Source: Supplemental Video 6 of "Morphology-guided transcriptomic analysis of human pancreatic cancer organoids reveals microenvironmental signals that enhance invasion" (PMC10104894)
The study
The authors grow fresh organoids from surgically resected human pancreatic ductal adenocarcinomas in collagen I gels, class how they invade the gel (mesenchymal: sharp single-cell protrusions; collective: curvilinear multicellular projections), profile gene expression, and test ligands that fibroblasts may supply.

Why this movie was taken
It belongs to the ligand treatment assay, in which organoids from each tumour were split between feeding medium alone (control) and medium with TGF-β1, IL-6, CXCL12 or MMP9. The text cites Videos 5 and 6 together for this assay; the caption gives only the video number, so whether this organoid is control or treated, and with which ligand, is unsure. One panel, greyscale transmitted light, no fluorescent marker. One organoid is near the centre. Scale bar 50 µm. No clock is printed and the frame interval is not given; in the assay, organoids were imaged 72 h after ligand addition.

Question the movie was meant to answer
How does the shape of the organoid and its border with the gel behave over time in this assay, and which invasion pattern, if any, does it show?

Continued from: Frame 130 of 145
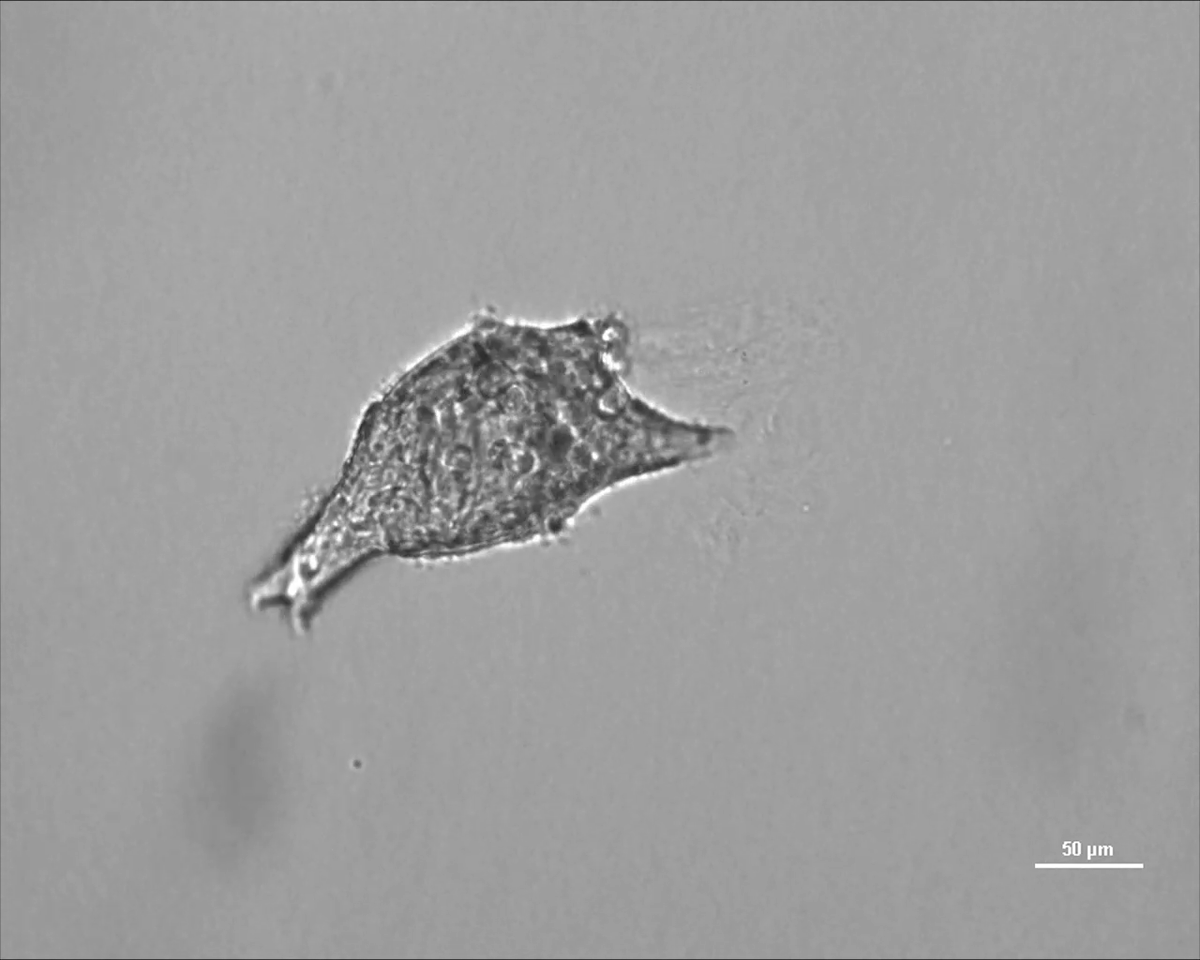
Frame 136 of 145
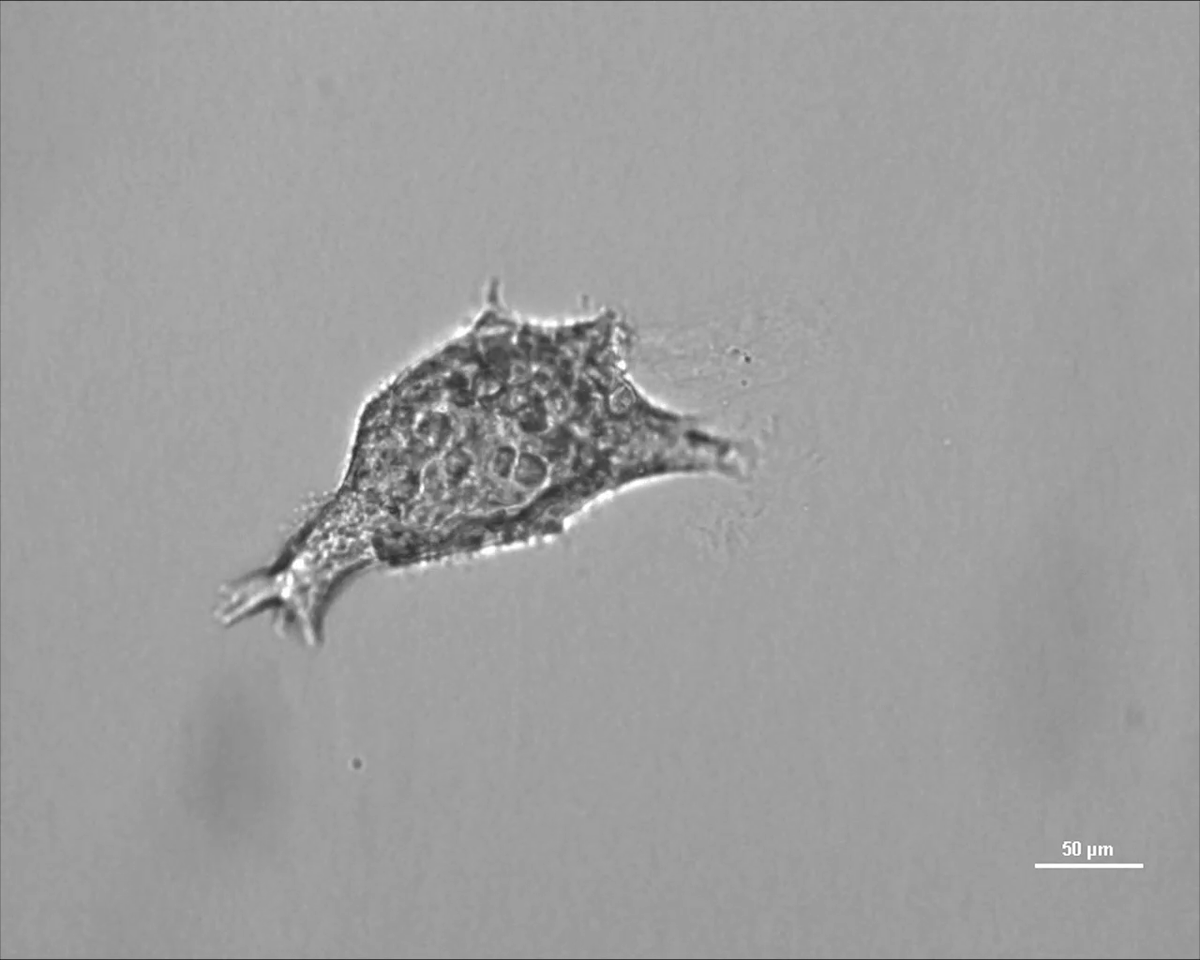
The organoid is now probing the collagen at several sites at once, with most growth at its first pole. Relative to the gel speck, the outer prong there reached nearly 20 µm further, quickly at first and then slowly, and its own end split into two fine tips. The inner prong gained up to 10 µm and a short third prong appeared between them. My reading that the inner probe was taking over was premature: both prongs persist, probably as actin-driven extensions on separate collagen grips.

At the second pole, a faint tip extended, withdrew to a blunt hook, then extended again on a slightly different heading, for a net gain near 10 µm.

A new spike about 15 µm long has formed and persisted on the previously smooth flank, with a smaller one near the third corner, so protrusion is no longer limited to the two main fronts. These spikes are sharp, but no cell has left.

The body behind the fronts is spreading too: its projected outline grew by almost a tenth. Cell growth would do this, but so would flattening, which thickness alone could tell apart.

The neighbouring cell's bright lobes have shrunk against the organoid; flattening, fragmentation or defocus would fit. Sharper rounded outlines and a seam along the lower flank support a multicellular body.

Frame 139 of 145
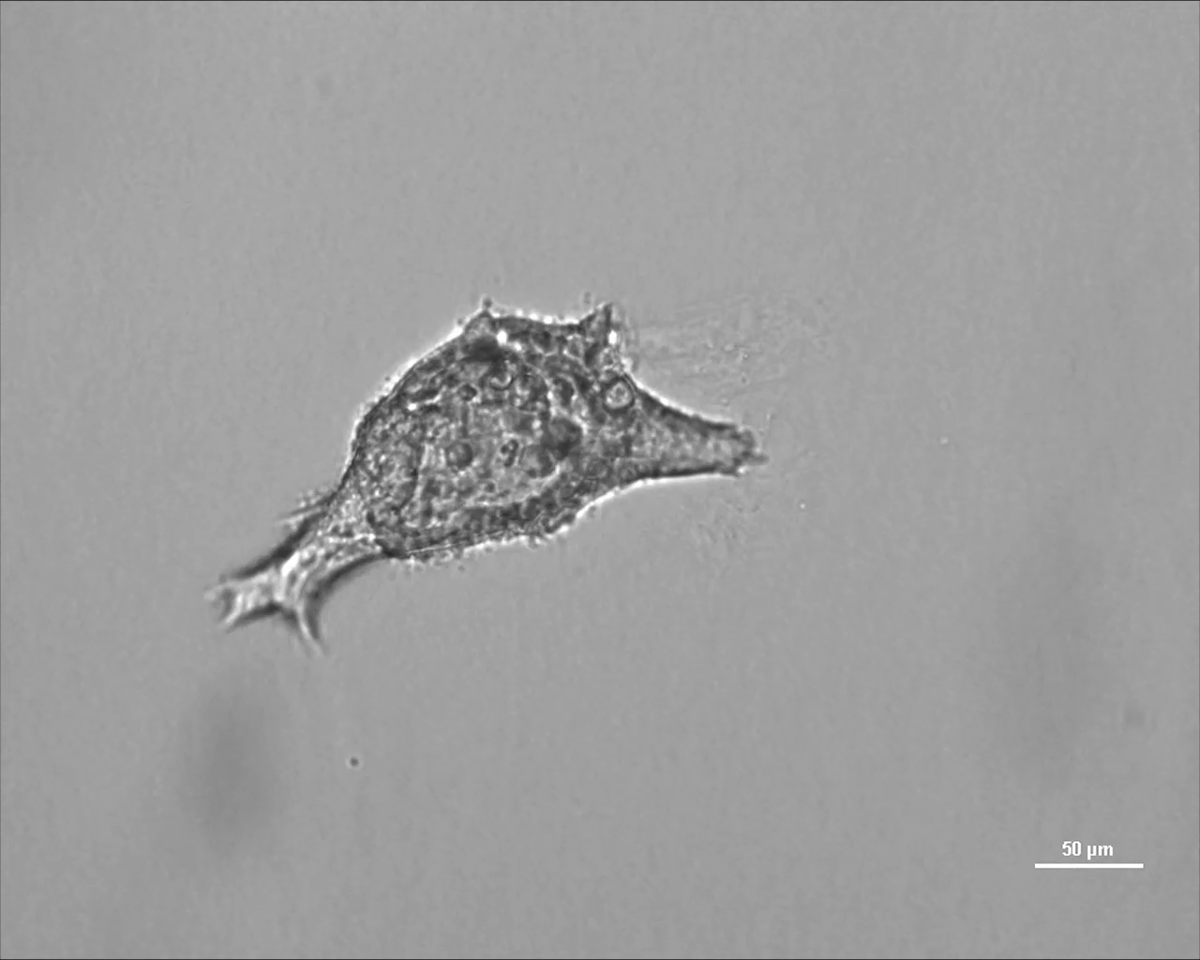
The organoid is consolidating its two main fronts while giving up some of its newer probes. At the second pole, the faint hooked tip has been replaced by a broad, granular neck with a ragged blunt end, about 5 µm further out. Cell content has probably filled in behind the probe, although sharper focus accounts for part of the broadening.

At the first pole, the inner prong gained a few micrometres and the outer tip splayed slightly. The short third prong has gone, leaving a smooth arch between the two survivors, as expected if tissue is stretched between two collagen grips.

The flank spike has shortened to roughly half, beginning as the border next to it briefly bulged, so my suggestion that invasion was spreading beyond the main fronts now looks weaker. The third corner has sharpened. Fine bumps fringe the lower flank, perhaps small blebs or microspikes.

The inner outlines changed with focus, so they remain unidentified. No cell has left, and cohesive outgrowth stays favoured.

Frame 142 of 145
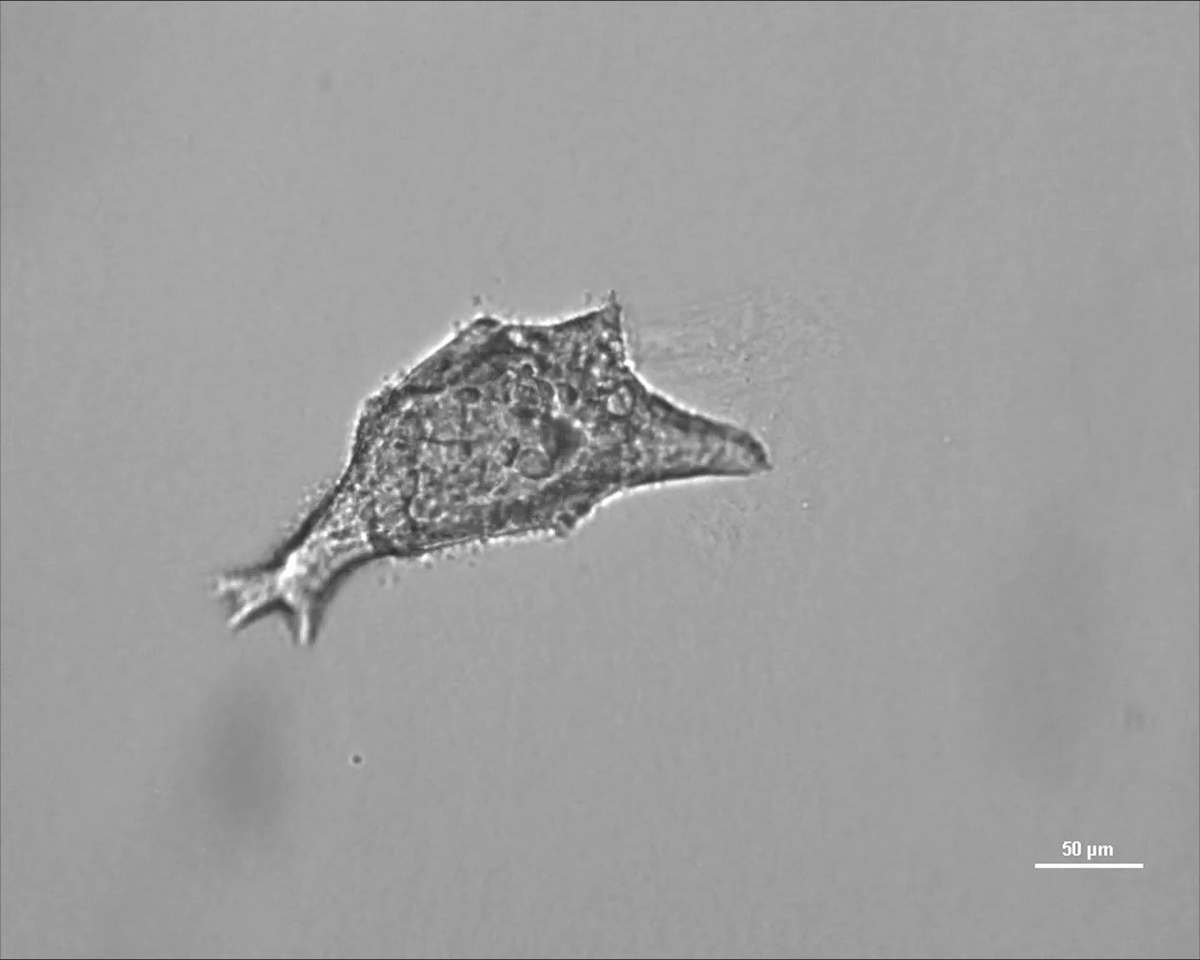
The organoid is tightening its outline between a few anchors, with little new reach into the collagen. At the second pole, the ragged, blunt end quickly narrowed to a point and then thickened into a slightly hooked beak. Relative to gel specks its tip gained only a few micrometres, so protrusions there probably merged onto one grip.

At the first pole, the inner prong abruptly swung about 7 µm toward the outer one and shortened slightly, probably after partly losing its grip and being pulled to a new line of tension. The fork persists. The flank spike has disappeared, leaving only fine bumps, so it was a failed probe.

The third corner extended by roughly 5–7 µm, first as a thin spike, then as a wedge, while the adjoining border became smoother and curved inward. That fits contractile tissue stretched between anchors. The neighbouring cell's bright lobes have faded, through flattening or defocus. Several rounded outlines inside are clearer again and could be nuclei or vacuoles. Everything remains attached, favouring cohesive outgrowth.

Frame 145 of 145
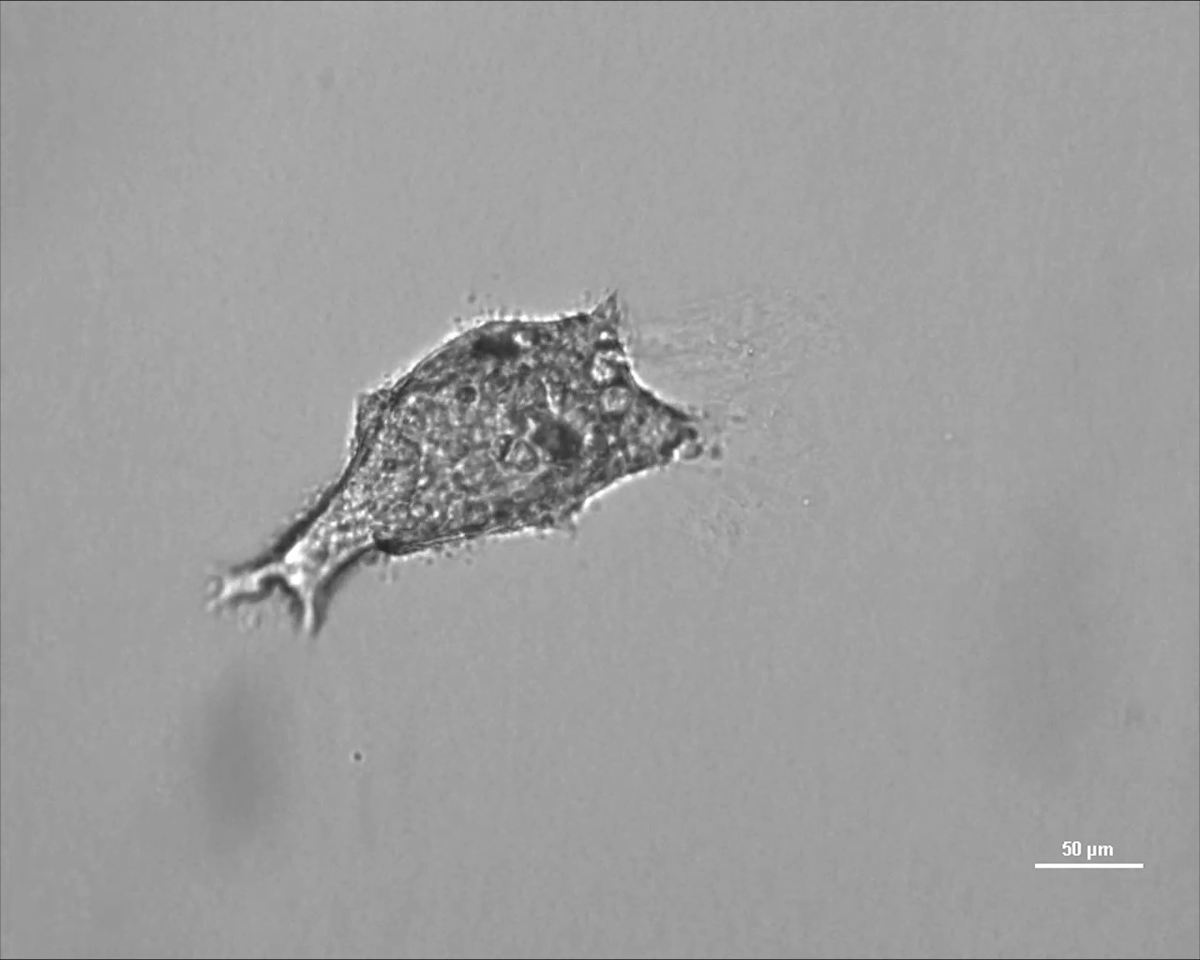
The organoid ends the movie by losing much of its second front, so even a long, thick extension into the collagen remains reversible. The beak held at first, then its end blunted with a clear, rounded, bleb-like swelling at the tip, and it collapsed by roughly 30 µm relative to gel specks. The short wedge left behind is fringed with small beads, with more beyond it, probably blebs, retraction remnants or shed fragments. The single grip I proposed last time, if present, did not hold; actomyosin tension probably broke it, with blebbing marking cortical stress.

The first front did not recoil with it: its broad neck and inner prong persisted, while the splayed outer prong simplified to one rounded tip. Anchorage therefore seems locally controlled. The neighbouring cell's lobes are clear again, making lasting flattening unlikely.

Overall, a compact organoid became an angular, multi-pointed body whose fronts repeatedly extend and retract while the body behind them kept spreading: its projected area has more than doubled since the start, even after this collapse. No intact cell visibly left, so attached, collective-like outgrowth is favoured over single-cell invasion, but cell borders and treatment remain unknown.

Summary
The organoid is a cohesive body of pancreatic cancer cells that probably advances by actin-driven protrusion, integrin grip on collagen and actomyosin pulling, none of which is labelled here. No clock or interval is given, and about one frame in three repeats the one before, so frame numbers give order rather than speed. At frame 1 it was nearly round, about 90 µm across, with one short protrusion. By frame 24 it had pointed fronts at opposite poles. Both then cycled through extension, reshaping and recoil. The second front collapsed and regrew between frames 45 and 63, with a second slip on the way. The first lost about 25 µm near frame 94 and regained it by frame 106, thin prongs leading and the neck filling in behind. From frame 117 both were long together. A third corner formed by frame 123 beside the neighbouring cell, and the first front forked by frame 126. By frame 145 the second front had recoiled about 30 µm, while the forked first front held. Despite these losses, tip-to-tip length rose from about 110 µm to about 260 µm (142), ending near 240. Projected area climbed almost steadily and more than doubled, and the core widened by about a quarter. The body therefore spread as well as stretched, by growth, flattening or both.

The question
The movie answers this partly. The organoid's shape and border are clear: a smooth, round border (frame 1) becomes lemon-shaped (24–31), then multi-pointed with inward-curving flanks (130–145), through repeated, reversible extension. The invasion pattern is less certain. Broad-based, tapering fronts continuous with the body (106, 130) favour collective-like outgrowth, and no intact cell visibly leaves. In the companion Video 5, treatment also unstated, a thin-walled cyst instead sends out much thinner, branching processes, with an elongated cell-like body ahead of it. Sharp prongs and spikes recur here too (94, 126, 136). In other pancreatic organoids spiky tip cells lead multicellular branches [PMC9445099], but TGF-β1 also induces spiky invasive branches [PMC12176653], so a mixed or mesenchymal pattern is not excluded. Without visible cell borders, the class stays provisional. With treatment unknown and no paired control, the movie cannot show a ligand effect.

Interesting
1. Fronts collapsed abruptly; at frame 145 the opposite front held, whereas near 94 it slipped about 5 µm. The first regrew over much the same reach (106). Invasion may be limited by local grip: in fibroblasts, pliable collagen favours adhesion retraction when contractility exceeds grip [PMC4643399]. Loosened collagen tracks may aid regrowth. The behaviour is clear; the cause is a guess. Collagen reflection imaging, traction measurements and myosin or integrin inhibition could test it.

2. The neighbouring cell repeatedly spread, rounded and became lobed, and the third corner formed along its process (123). It could be a stromal guide or a tumour cell joining the organoid. Its proximity is clear; its identity and influence are unknown. Keratin and fibroblast markers, then laser ablation of this cell, would help.

3. The second front pointed toward the wrinkled sheet, which stayed almost fixed in the gel, so it looks more like matrix or remnants than crawling cells. Between frames 40 and 145 the sheet and a gel speck on the organoid's far side drew together by about 4 µm, as if the organoid were pulling the gel inward. Confidence is low, because this is close to tracking error and focus shifted; focus may also explain the sheet's fainter late relief. Collagen and membrane labelling in z-stacks would test this.

